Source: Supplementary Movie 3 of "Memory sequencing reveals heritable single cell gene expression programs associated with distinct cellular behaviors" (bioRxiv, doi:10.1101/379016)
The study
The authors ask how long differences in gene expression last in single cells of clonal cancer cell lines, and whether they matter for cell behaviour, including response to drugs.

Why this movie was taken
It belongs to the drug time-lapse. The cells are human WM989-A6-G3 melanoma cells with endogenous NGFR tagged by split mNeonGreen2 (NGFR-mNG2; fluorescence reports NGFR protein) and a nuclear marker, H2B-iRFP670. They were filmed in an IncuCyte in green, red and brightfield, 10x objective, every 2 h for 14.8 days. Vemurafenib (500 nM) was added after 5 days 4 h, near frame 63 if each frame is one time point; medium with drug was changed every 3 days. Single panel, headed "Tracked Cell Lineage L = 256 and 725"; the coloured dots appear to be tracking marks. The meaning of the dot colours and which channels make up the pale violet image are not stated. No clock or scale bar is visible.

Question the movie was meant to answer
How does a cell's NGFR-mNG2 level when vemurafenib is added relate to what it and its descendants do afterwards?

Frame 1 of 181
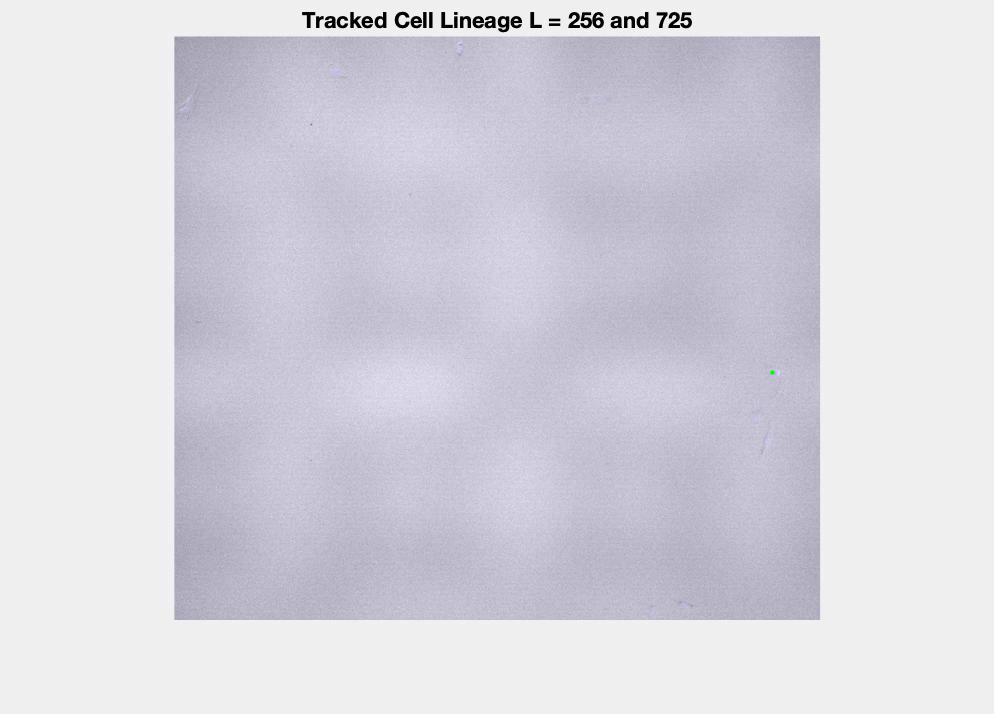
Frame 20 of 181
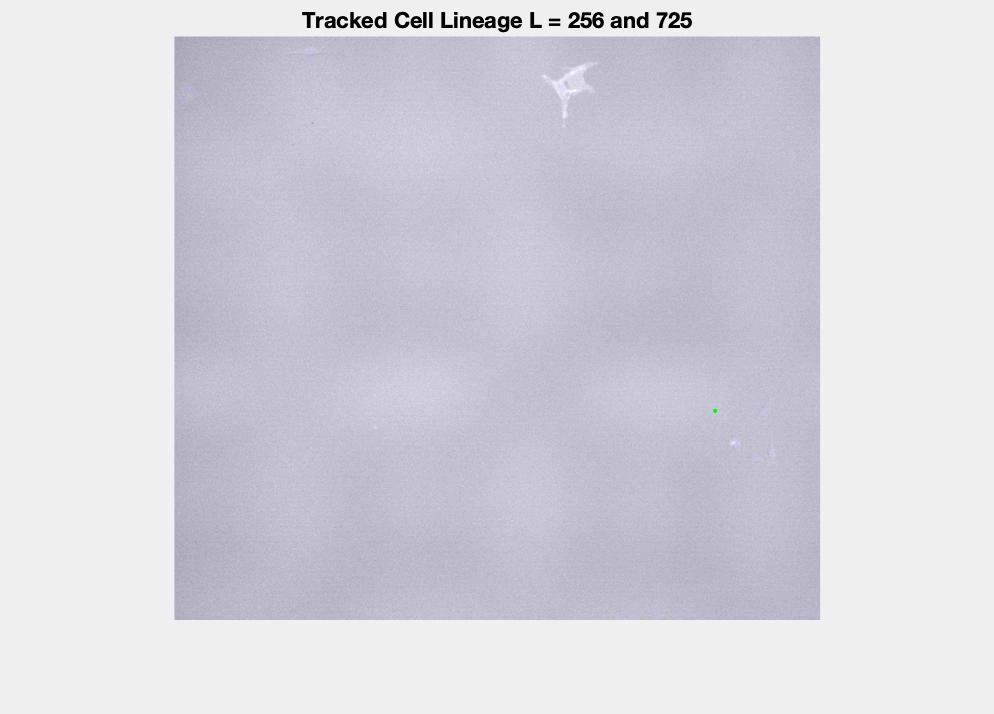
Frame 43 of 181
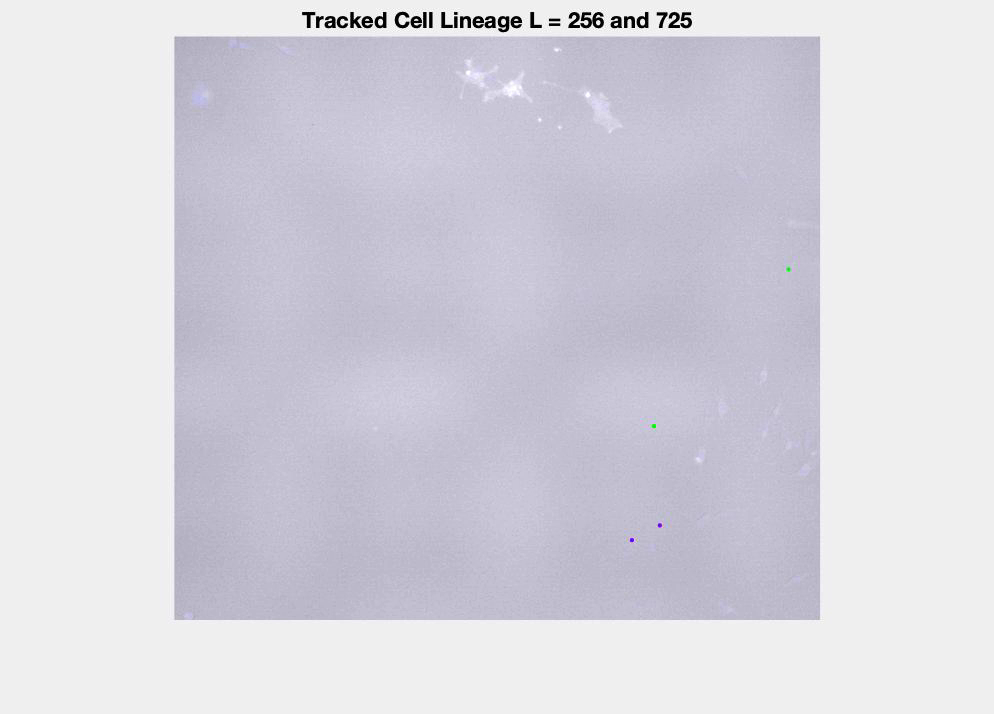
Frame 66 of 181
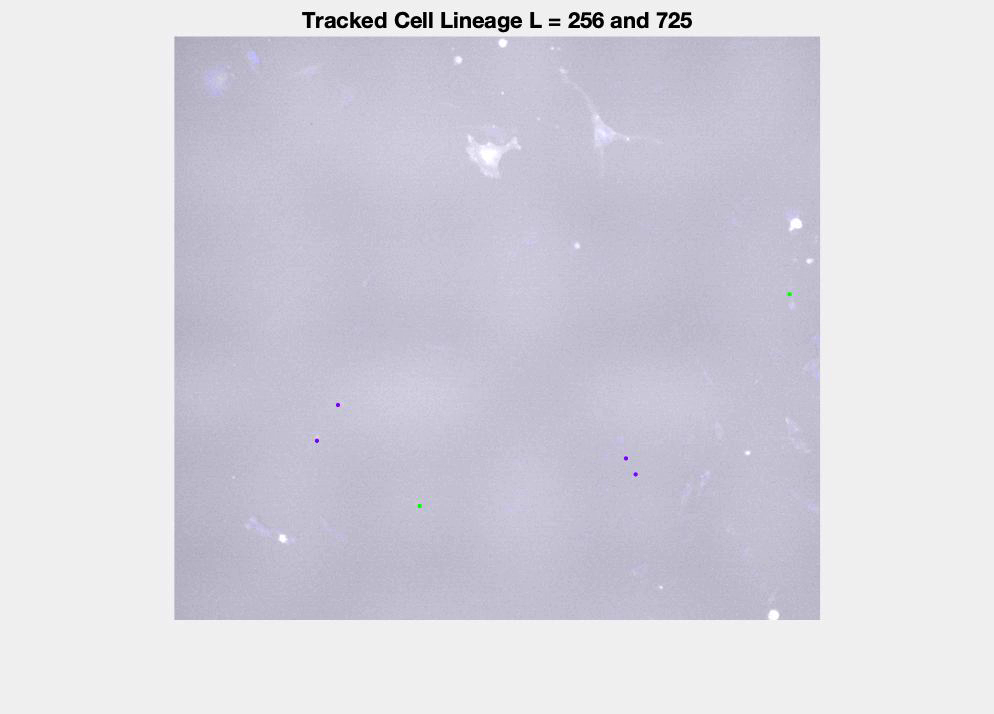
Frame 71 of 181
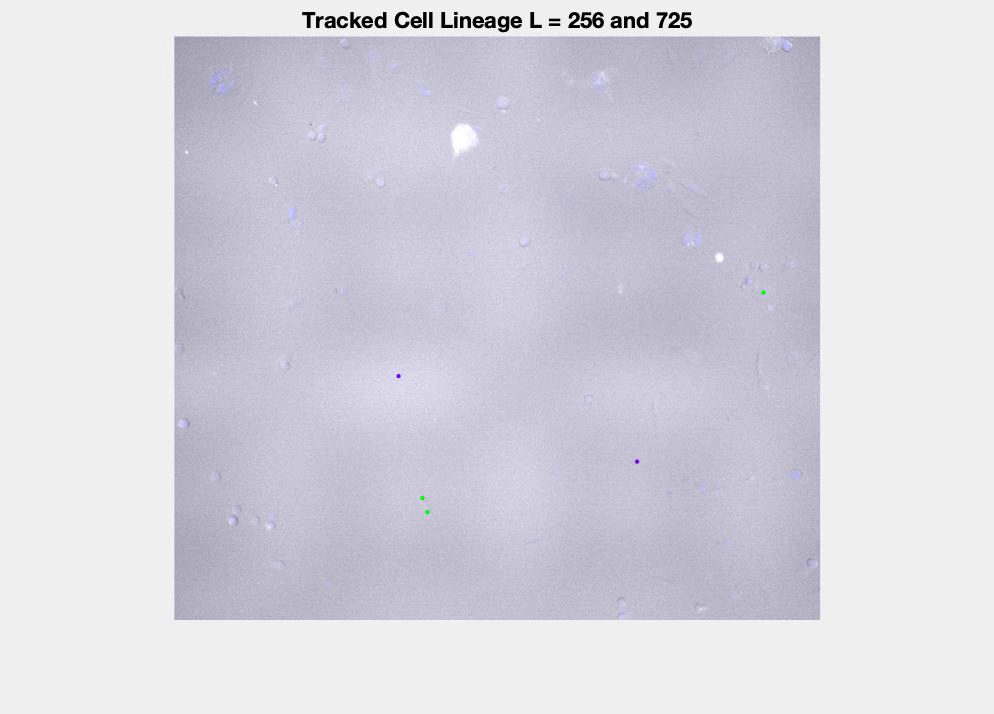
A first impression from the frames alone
A resident, apparently non-dividing cell enlarges before drug, then turns NGFR-bright after the frame-71 disturbance. Seen: one faint cell keeps nearly the same place from the opening frames to about frame 103, with no convincing division, while neighbours in the tracked families divide several times. Its dim body grows broader and more distinct between about frames 37 and 67 and looks granular at 71-73. Its contrast then shifts from the dim type shared by other faint cells to the bright type by 83-93, and it is gone at 106. Inference: because it was resident before and after the disturbance, it is a cleaner candidate for drug-induced NGFR than cells redeposited at frame 71. Its size and lack of division suggest a slow-cycling, senescent-like or polyploid state that preceded drug. Dying-cell autofluorescence, contraction or a focus change could also brighten it, and its later loss means the rise did not mark durable survival.

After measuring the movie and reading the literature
One swelling cell fails to split, then dies
In one untracked melanoma cell, filmed before the drug, the nuclear signal grew several-fold through two or three apparent rounding episodes with no lasting split, and within about a day of the probable drug addition it lost that signal, stopped moving and brightened like a corpse, so its late glow is probably not drug-induced NGFR.

What could not be tested comes first: there are no raw channels, DNA measurement, death marker, untagged or undrugged well, and no clean single-cell division control. Everything below concerns one cell.

The cell in the upper-left corner is real and can be followed from frame 1 to 105. Its integrated blue, inferred to be H2B, rises from 650 to 10,465, while the median of other objects stays near 600 as their number grows. Mean blue peaks three times, at frames 14, 33 and 57, and each time one larger body re-spreads. Radius supports the first two compactions but not the third, and gives false dips at frames 9 and 22. Between compact frames 14, 35 and 59 blue rises 1.7- and 1.9-fold. A small piece beside the cell at frame 36 is no longer separate by 38. Failed division making a polyploid or multinucleate cell is the simplest inference (about 55%), and it fits better than a non-cycling senescent cell. Against it, another cell at (643,176) shows similar blue just after frame 71, and its reading appears to change about 3-fold at the focus jump, so absolute blue is not a reliable ploidy measure.

The frame-71 jump (140 h) is probably the drug addition: the Supp. Fig. 5 legend gives 6 d 4 h and its line lies near day 6, although Methods say 5 d 4 h. Grain appears in that same frame, so it may be only focus.

From frame 76 to 82 blue falls from 10,431 to 1,966 without clipping; between 80 and 82 it halves at constant white. Later blue cannot be read, because white masks it even in live NGFR-high cells. The outline then freezes: correlation 0.96-0.99, against 0.09-0.59 in the live pair. Of 38 white objects, this one included, 22 brightened over at least five frames and 37 vanished at frame 106, while tracked dots went from 7 to 6. Death followed by corpse brightening is likely (about 80%); the source of the light, and whether drug or medium exchange killed the cell, are untested.

The paper does not discuss or plot this cell. The nearest opened work, PMC9287415, already shows BRAF-V600E causing cytokinesis failure; what is left is one low-resolution case of apparently repeated failure in a human melanoma line. The sequence did not repeat in 2 of 2 other movies opened. White brightness here should not be read as NGFR without evidence that the cell is alive.

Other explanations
- Vemurafenib-induced NGFR in a live cell: the rise follows probable drug addition, but the outline is frozen and nuclear blue falls first. Some mNG2 contribution is not excluded. About 12%.
- Senescent or quiescent growth without mitosis: fits enlargement and the failure of radius to confirm all three episodes; the two clear compactions argue against. About 15%.
- Fusion or engulfment: a small body at 36-37 and contacts at 68-69. Frame-36 parts sum to 4,255 v 4,443 at frame 35, favouring a piece shed by the cell itself. About 12%.
- Focus, compression or display scaling producing the rise: can change blue about 3-fold but would not alone lift one object about 14-fold while the median of others is flat. About 10%.
- Two different cells joined at frames 59-60: about 8%.
The first-phase rivals (senescence, fusion, display, mislink) share the 45% left by explanation 1; the NGFR rival belongs to the 20% left by explanation 2.

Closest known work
Nearest opened: PMC9287415. BRAF-V600E causes whole-genome doubling by cytokinesis failure, live-imaged in RPE-1 H2B-GFP cells, with binucleate melanocytes in zebrafish. Same: oncogenic BRAF, failed division without drug. Differs, and all that is left as new: one human melanoma cell in an established line, apparently failing two or three times in succession, then lost after probable vemurafenib addition.
- PMC9957731 (opened): endomitosis and karyokinesis without cytokinesis in ovarian giant cells filmed with H2B. Same mechanism class; different tissue, better resolution.
- PMC8257792 (opened): slippage in 11% of FLO and 28.6% of 7 JH-Eso-Ad1 oesophageal cancer cells. Same: slippage to polyploidy; differs in tumour and single mitosis followed.
- PMC11269155, PMC9581214 (abstracts only): reviews of polyploid giant cell formation.
- PMC8835814 (abstract only): NGFR reporter in melanoma; no ploidy in the opening shown.
- Two searches on brightening of dead cells found nothing directly comparable; that dead cells can gain broad autofluorescence is general knowledge.

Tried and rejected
- First crop missed the cell.
- First automatic track jumped to a neighbour after frame 59; restarted at frame 60 and the link checked by blue content.
- Rounded diameter: too noisy, 26, 27, 23, 36 px.
- Radius as a rounding detector: false dips at frames 9 and 22, no dip at 57-59.
- Normal-division control: neighbour pair was already two cells; tracked cells unusable because of dots.
- My earlier statement that this cell is about three times above the 97th percentile of others implied it was unique; withdrawn, because (643,176) reaches similar blue at frames 71-76.
- My earlier "three roundings" is narrowed to two supported and one weak. My earlier "36 of 38" white objects lost is 37 of 38 when means are not rounded.
- Blue loss after frame 83 as evidence of death: dropped, because white masks blue.

